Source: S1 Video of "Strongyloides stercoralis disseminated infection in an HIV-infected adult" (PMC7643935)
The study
The authors describe a 66-year-old man with HIV infection, admitted to intensive care with altered mental status, who then needed mechanical ventilation. They examined body fluids and biopsies by microscopy, culture, histology and PCR, looking for the nematode Strongyloides stercoralis and for other infections.

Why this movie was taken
It accompanies the microscopic examination of the patient's bronchoalveolar lavage (fluid washed from the lungs). It shows unstained fluid, with no fluorescent marker or dye; a separate still figure shows a Giemsa-stained larva. The long worm-like body is a larva of S. stercoralis, as named in the caption. The paper does not identify the many small round objects or the other debris. Single panel, apparently transmitted light. The text cites the movie before it describes antiparasitic treatment, but the sampling day of this clip is not stated. Magnification, scale, frame interval and playback speed are not given; no clock or scale bar is visible in the frames supplied. About 92 of the 170 frames are distinct, so some are repeats.

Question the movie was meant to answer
What are the appearance and state of the larva in the unstained lavage fluid, and what, if anything, changes during the clip?

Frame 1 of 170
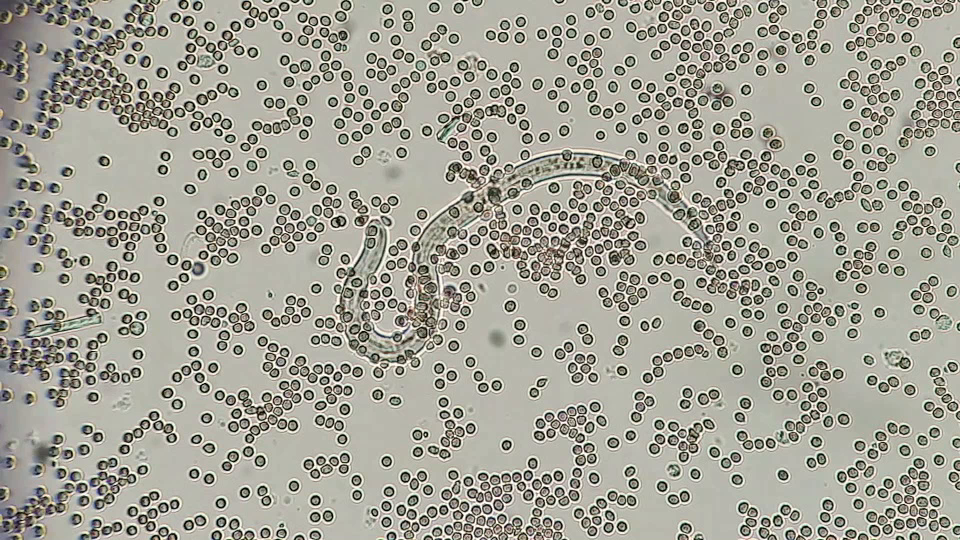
The system is a *Strongyloides stercoralis* larva in fluid washed from a patient's lung. In this parasite's known autoinfective cycle, larvae that mature inside the host cross the gut wall or perianal skin, reach the lungs, break into the air spaces, and are coughed up and swallowed. Weakened immunity can let this cycle amplify, although the clip alone cannot show that.

The larva moves by contracting longitudinal muscles against pressurised body fluid enclosed by a flexible cuticle, so it bends rather than shortens along its length. Here its body is intact and smoothly outlined, hooked into a tight U near the blunt end, probably the head, then arched toward a finely tapered end, probably the tail. Granular material along the interior of the arched part probably belongs to the intestine. Such a strong bend fits active muscle, but one frame cannot separate a living larva from one fixed in a curve.

The small, uniform cells around it, with no evident nuclei, are probably red blood cells, which would fit bleeding into the airspaces from larval migration, other lung disease or the lavage itself. A few larger, granular cells may be leukocytes or epithelial cells. The following frames test whether the larva changes posture, and whether any movement is its own rather than fluid drift.

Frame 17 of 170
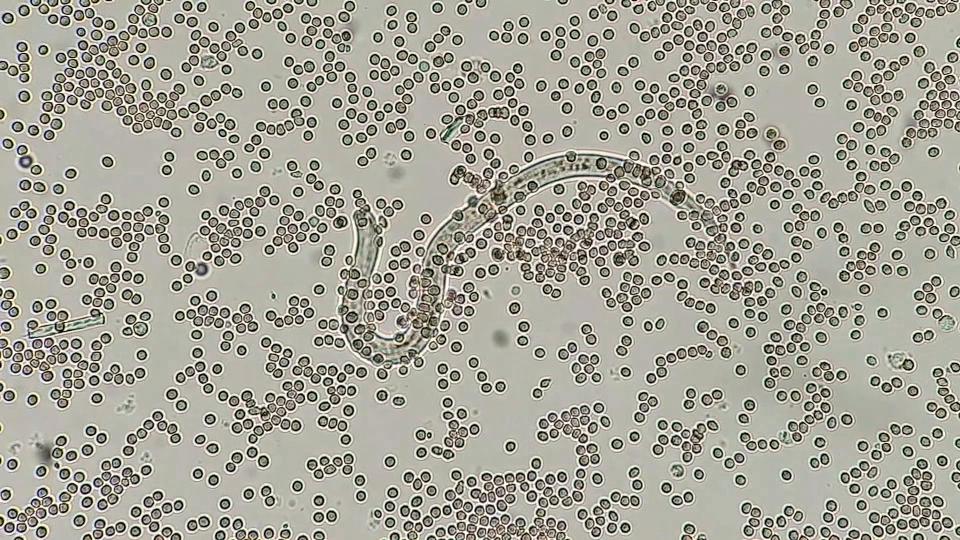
The larva is alive: its blunt front end, probably the head, swings while most of the surrounding cells hold their arrangement. The tip first leans slightly toward the inside of the hook, then bends outward by the end of the interval, and the hook opens a little. Most cells share only a slight common shift, too small and uniform to explain this local bending, and a few cells next to the tip are displaced. That makes a current an unlikely cause and weakens the idea of a larva fixed in a curve.

Muscle on one side of the body is probably shortening as the other relaxes, with internal pressure restoring the shape. The tapered end also seems to change its line among the cells, though they partly hide it. The bottom of the hook and most of the arch stay nearly in place, so this is bending without clear travel. The likely red cells remain round and intact; their changed look along one edge is optical.

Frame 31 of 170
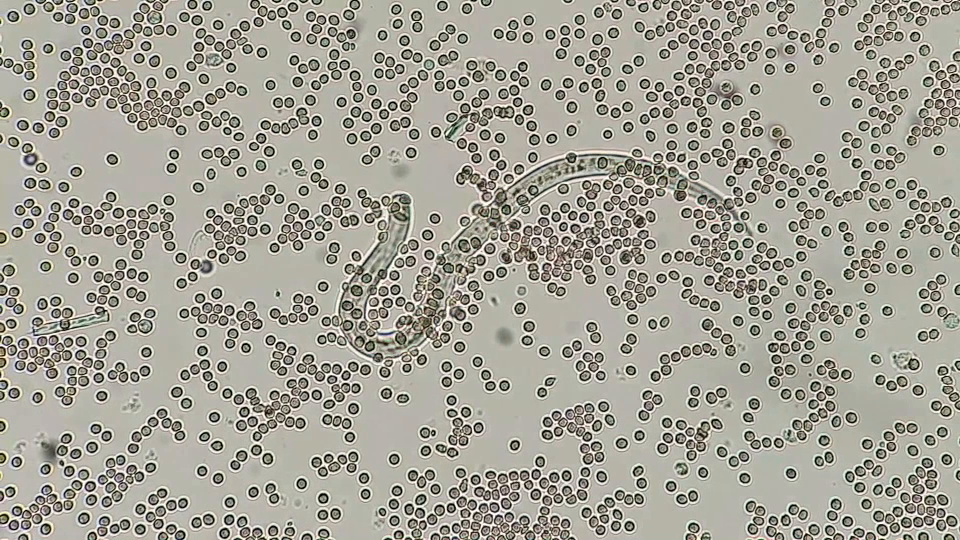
The larva reverses its bend: the probable head, which had just turned outward, sweeps back toward the inside of the hook. The swing starts slowly, speeds up mid-interval and eases by the end, leaving the front limb leaning toward the rest of the body. Longitudinal muscle on the inner side is probably now shortening while the opposite side relaxes, as alternating nerve signals would produce.

The movement also involves more of the body than before. The base of the hook shifts slightly, the limb behind it slants away from the head, and the rear arch flattens into a longer curve leading to a clearer tapered end. The dark granules inside the arch give a landmark: as the head comes in, they move nearly one cell diameter toward the hook. The body is therefore probably sliding a little forward along its own curve, rather than only passing a bend backward.

Cells beside the head part or stay behind while distant groups keep their pattern, so the larva is driving the motion. It still makes no clear progress, perhaps because thin fluid and loose cells give little to push against.

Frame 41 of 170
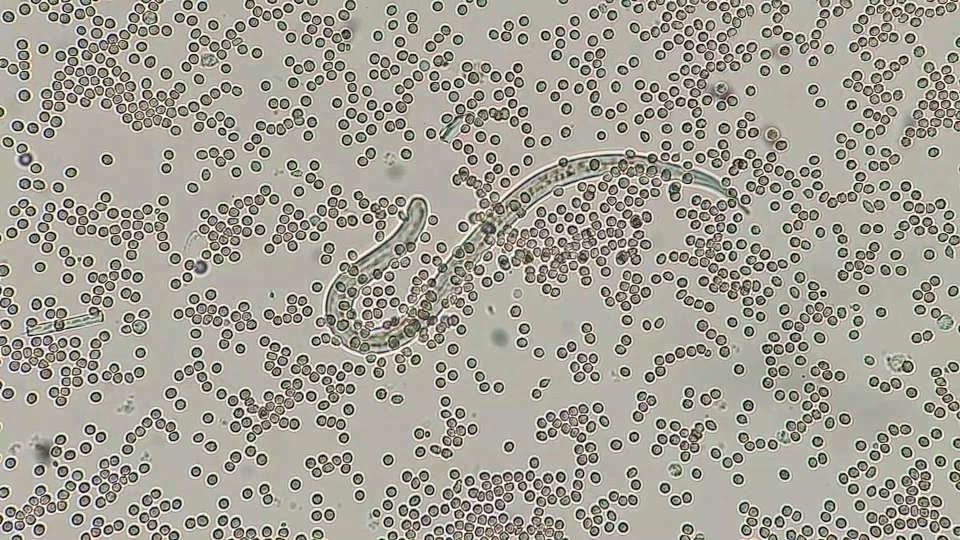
The larva continues its inward bend, and the rear now seems to feed body length into the hook. The probable head moves steadily toward the rest of the body, easing late, while the hook's outer bend bulges the opposite way, widening the loop around the cells it encloses. Longitudinal muscle on the inner side is probably still shortening, with internal pressure keeping the body from kinking.

At the same time the tapered end lifts and draws back toward the arch, and the darkest intestinal granules move about another half cell diameter nearer the hook. The sliding along the larva's own curve therefore seems to continue, although cells and focus partly hide both landmarks. The head swings sideways more than it advances, so the wider hook probably takes up that length.

Distant cells share only a slight drift, so the larva itself drives the change. Its smooth outline and coordinated front and rear movement suggest that neuromuscular control is working.

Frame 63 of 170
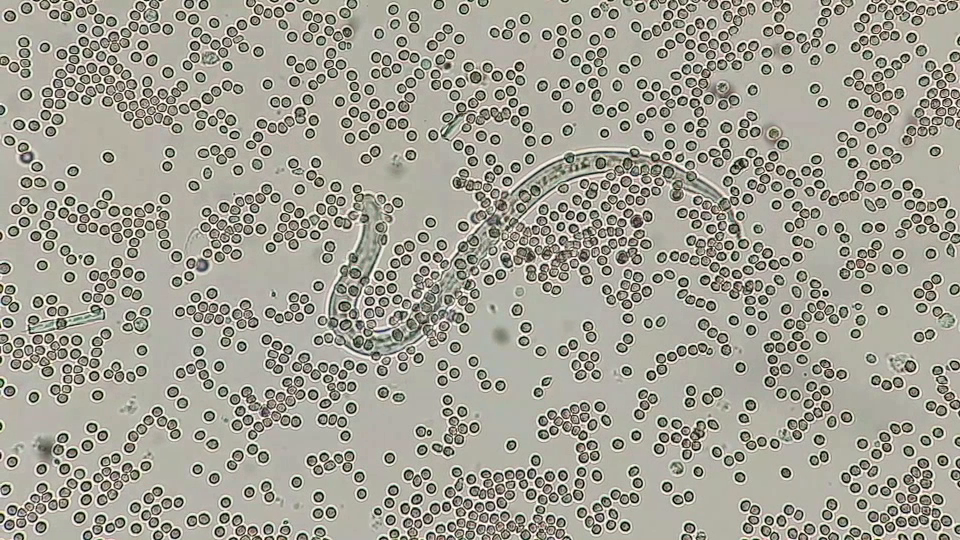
The larva pauses, then flicks its probable head outward, reversing the inward sweep. The head barely moves at first, swings away from the rest of the body in one quick burst (fast enough to blur midway), and has begun to lean back inward by the end. Muscle on the outer side of the bend is probably now shortening while the inner side relaxes. The uneven timing fits bursts of muscle activity better than drift, and distant cells hold their pattern.

The rear answers almost together. As the head opens the hook, the dark intestinal granules shift back toward the tail, and the tapered end extends and curls toward the concave side of the arch. The granules then return partway as the head does. This strengthens the case for sliding along its own curve, now seen in reverse, so the larva shuttles back and forth without net travel.

Cells near the tip are jostled and the head now overlaps some, probably passing above or below them.

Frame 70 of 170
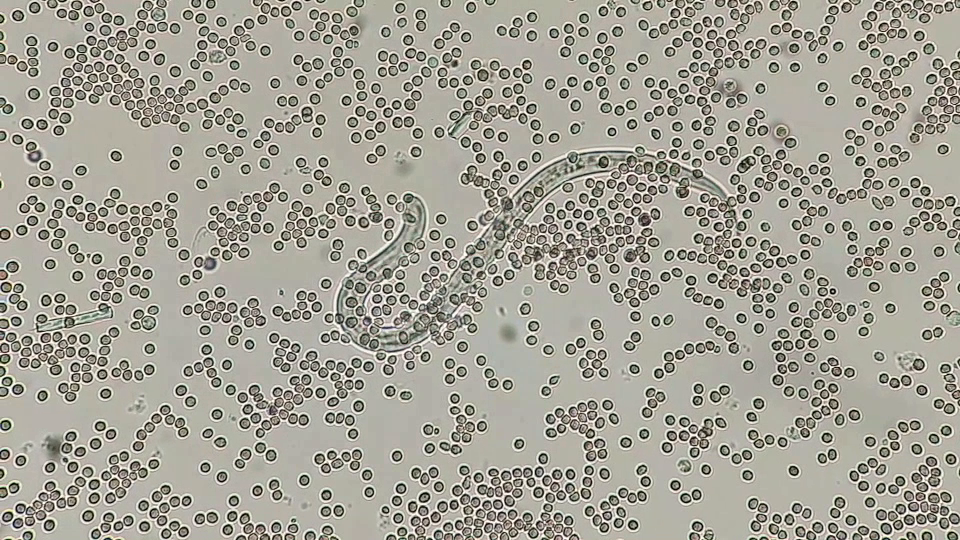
The larva now bends its front half in two opposite directions at once, giving it an S shape. The limb behind the probable head sweeps inward, easing at the end, while the last stretch toward the tip curves back outward ever more sharply. Longitudinal muscle is probably shortening on the inner side along the limb and on the outer side near the tip. One muscle command along the whole front would not give this shape, so neighbouring regions must be controlled separately.

In other nematodes, forward undulation starts with a bend at the head that passes backward. The new counter-bend could be such a start, or just a head swing, since it has not yet travelled.

The hook and arch keep much the same outline, but the body moves through that outline: the dark granules in the arch shift just over one cell diameter toward the hook as the head comes in. Inward sweep and forward sliding go together again, so the swinging front probably pulls the rear along its own curve. Cells the head has crossed mostly stay put, which suggests it moves at a slightly different depth.

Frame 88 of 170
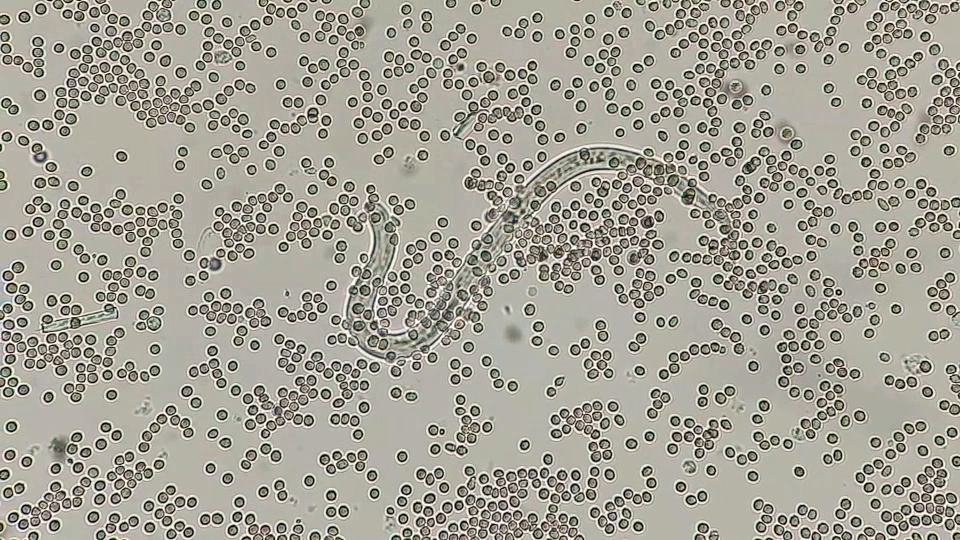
The larva abandons the inward sweep and throws its probable head outward again. The head holds at first, swings away from the rest of the body in one quick burst, then creeps further. The sharp counter-bend near the tip eases into a shallow outward curve along the limb behind it. Outward-side muscle has therefore probably begun shortening further back as tension near the tip falls. This weakly favours a bend passing backward, but the hook still curves the opposite way and has narrowed, so no wave has crossed it.

The rear recoils with the head: the granules in the arch shift about one and a half cell diameters toward the tail, mostly during the burst, undoing the forward slide of the inward sweep. Late in the interval the rear arch also tightens, its tail side dipping toward the concave side, although cells hide the tail tip. The larva gains no ground.

The head enters a cell cluster and disturbs some neighbours. One looks narrow beside it, as a disc tipped on edge would, which fits the tentative red-cell identification.

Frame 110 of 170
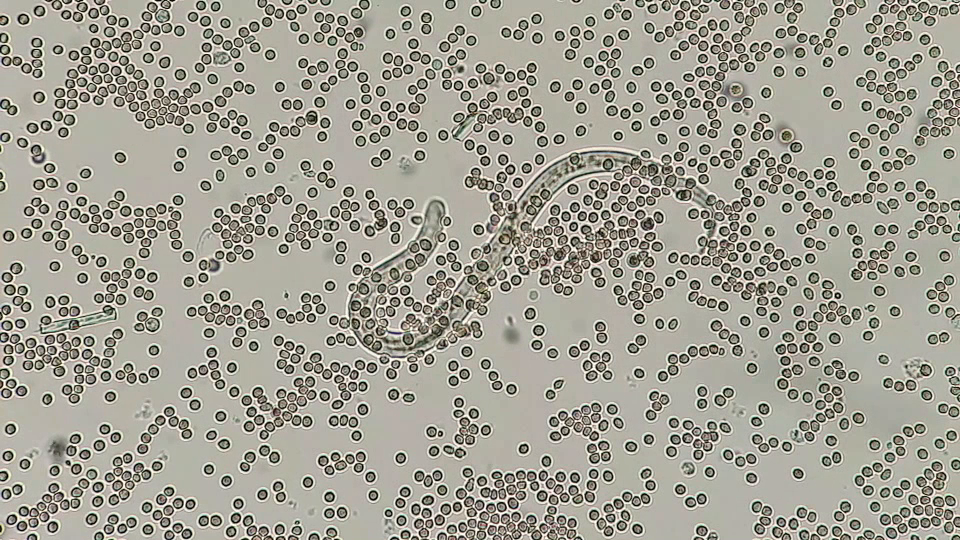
The larva pulls its probable head back toward the rest of the body, repeating the sweep-and-counter-bend posture seen before. After a brief hold, the front limb swings inward in two steps with a pause between, the second carrying it furthest, and its very tip ends with a slight outward bend. Inner-side muscle is probably shortening again along the limb, with a separate, weaker contraction on the opposite side at the tip.

The outward curve I tentatively read as passing backward has faded without crossing the hook, so that idea weakens. The rear is active too. The tapered end first curls further into the concave side of the arch; then, during the second step, it draws up along its own line while the arch granules move more than one cell diameter toward the hook. Forward sliding thus accompanies the inward sweep once more, but the hook's base hardly moves and the larva makes no clear progress.

Drawn clear of the cell cluster, the head shows a smooth, rounded tip and a pale interior, unlike the granular arch. A nematode's pharynx usually looks clearer than its intestine, so this fits a head, but the stretch before the tapered tail is also rather pale, so the blunt and fine tips remain the better guide. The larval stage remains unresolved.

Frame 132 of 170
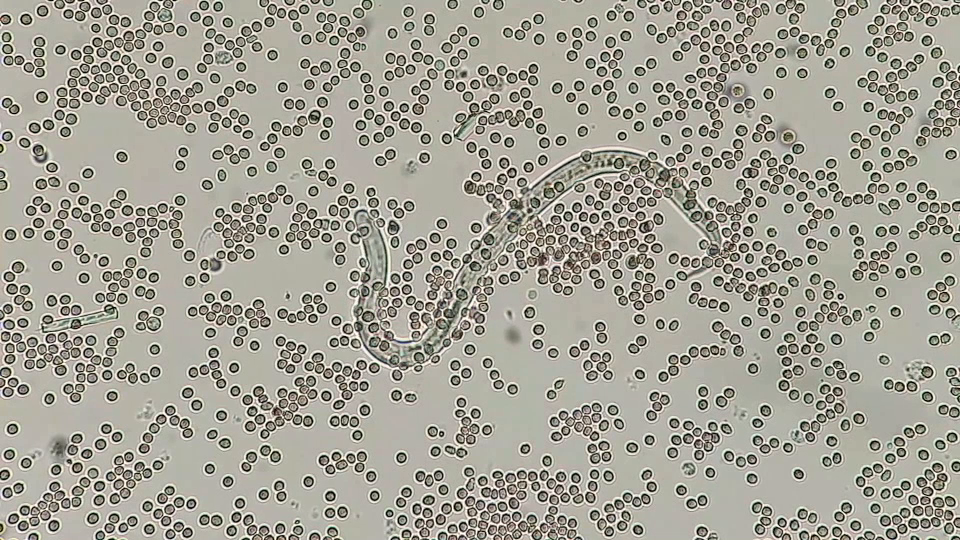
The larva repeats its hold-then-flick: the probable head stays almost still for the first third, swings outward quickly enough to blur, then slows as it reaches the neighbouring cells. Outer-side muscle is probably shortening along the front limb, which ends in a gentle outward curve, while the base of the hook keeps the opposite bend and the rear arch reverses it again. These alternating bends resemble a nematode's undulating posture, but they still do not pass down the body as a clear travelling wave.

The rear changes with the head. The limb between hook and arch straightens, the hook narrows, and the tail bends more sharply, its fine tip emerging from the cells. The dark intestinal granules run tailward by nearly three cell diameters, the largest slide so far, and the tail tip pushes out along with them. The body is clearly moving backward along its own curve, probably as recoil from the strong outward swing of the front.

A few cells by the head shift or tip while distant groups hold. The larva remains vigorous but does not leave its place.

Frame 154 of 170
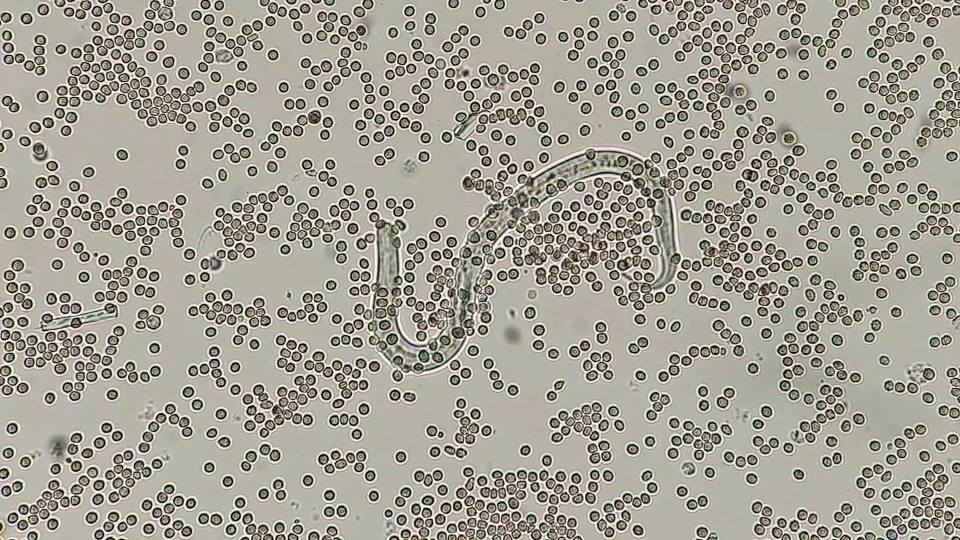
The larva now works mainly its rear: the tapered tail sweeps fairly steadily toward the concave side of the arch, turning it into a deep crook with a curled tip. Inner-side muscle of the arch is probably shortening, without the burst seen in the head flicks. The probable head only wavers inward, outward and inward again, ending with a straighter front limb.

The dark intestinal granules follow the first waver: they edge toward the hook, then move back to finish about half a cell diameter nearer the tail. After that they stay still while the head comes inward again and the tail keeps curling. The tail therefore draws in by bending rather than by forward sliding, and the coupling between inward head sweep and forward slide fails here. The head tip also pulls back a little and the hook's two limbs become more parallel, so the body, if anything, settles slightly backward. In forward-moving nematodes, bends pass tailward as the body advances; this larva deepens its rear bend without advancing.

Distant cells hold their pattern, so the larva drives this change; it remains active from head to tail without clear travel.

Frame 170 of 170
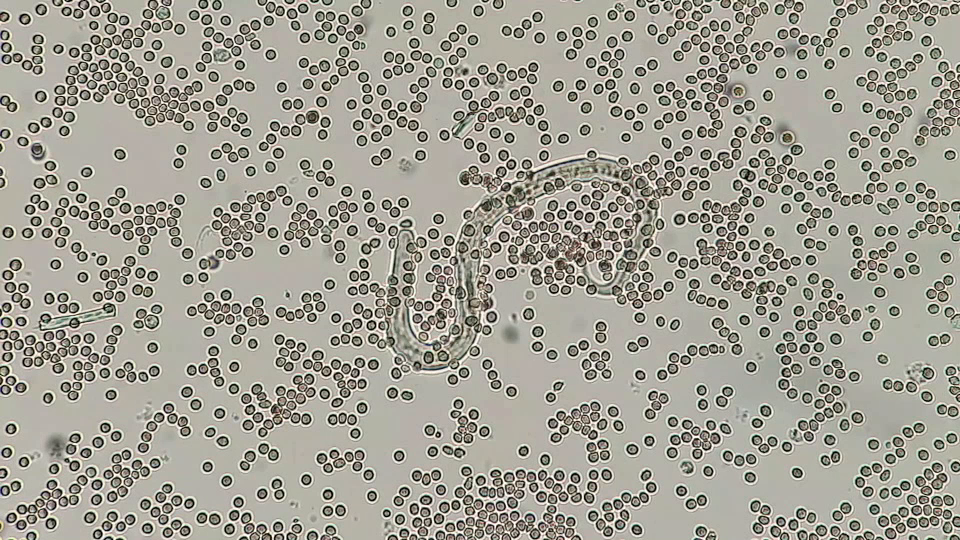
The larva ends the clip curling at both ends. Its probable head sweeps inward over the first half of the interval, then eases back slightly, while the tail keeps drawing in steadily until it forms a tight hook under the arch. Inner-side muscle is probably shortening in both regions, on different time courses.

Late on, the middle joins in: the limb between hook and arch becomes more upright and bends more sharply into the arch, which flattens and dips. The hook's base also shifts toward the tail side, so the bends crowd together, but granule movement is too small to show sliding. A cell at the head tip lies narrow, like a disc on edge, again fitting a red cell.

Throughout the clip the larva stays alive, intact and active without clear travel, and shows no obvious weakening. That establishes a living parasite in the sampled fluid, but not its stage, the overall larval burden or any response to treatment.

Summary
The *Strongyloides* larva probably moves by shortening longitudinal muscle on one side of its body while pressurised fluid and a flexible cuticle restore its shape. Its blunt end, probably the head, stays hooked while the body arches to a tapered tail. Times are frame numbers, because the real frame interval is unknown.

The head swings outward by frame 17 and inward through 31 and 41. It flicks outward by 63, and by 70 the front has an S shape. Outward flicks recur by 88 and 132, with an inward sweep between them by 110. From 132 to 170 the tail takes over, curling from a sharp bend into a tight hook as the hook and arch crowd together.

Until about 132 the dark intestinal granules keep step with the head: toward the hook with each inward sweep (41, 70, 110), toward the tail with each outward flick (57, 88, 132), by roughly one to three cell diameters. The body thus slides back and forth along its own curve. During the final tail curl this coupling weakens, and the granules end slightly nearer the tail. The larva makes no clear net progress. Distant cells keep their pattern, so the larva drives these movements.

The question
The movie answers this clearly for appearance and viability, and partly for change. The larva is intact and smoothly outlined, with a pale front, a granular interior further back, a paler stretch before the tail and a finely tapered tail (frames 1, 110, 132 and 142). It is about 65 surrounding-cell diameters long and slender, about 3.5% as wide as long. It is alive: its head reverses repeatedly (17, 31, 63, 88, 110 and 132) and its tail bends independently of drift (154 and 170).

What changes is posture, from mainly head swings to strong tail curling, with no obvious weakening. The clip does not establish larval stage, parasite burden, migration through tissue or response to treatment. One larva over an unknown time cannot show a trend in the patient.

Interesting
First, the larva often holds still, then flicks its head outward, whereas inward sweeps are slower, sometimes with a pause, and the rear slides in answer. This could mean uneven muscle drive at the front with the rear passively pulled and pushed, without a sustained travelling wave. I am fairly sure of the pattern, since the holds span several distinct images, but not of real speeds. Time-stamped recording of several larvae in thin and viscous fluid would test it and show whether low resistance prevents travel.

Second, body proportions bear on stage. If the cells are red cells of 7 to 8 µm, the larva is roughly 0.45 to 0.5 mm long; its slenderness fits published filariform stages (2.8 to 5.2%) better than a first-stage rhabditiform larva (6.9%) (PMC11784425). The pharynx is not resolved, and I cannot tell a pointed tail tip from a notched one, so the stage stays open. High-magnification measurement of pharynx length and tail-tip shape would help.

Third, many small, uniform cells sometimes look like discs on edge, so they are probably red cells, suggesting bleeding in the lung or during lavage. I am fairly confident of their identity, not the cause. Giemsa staining, serial lavage and iron-laden macrophage counts would help separate these.

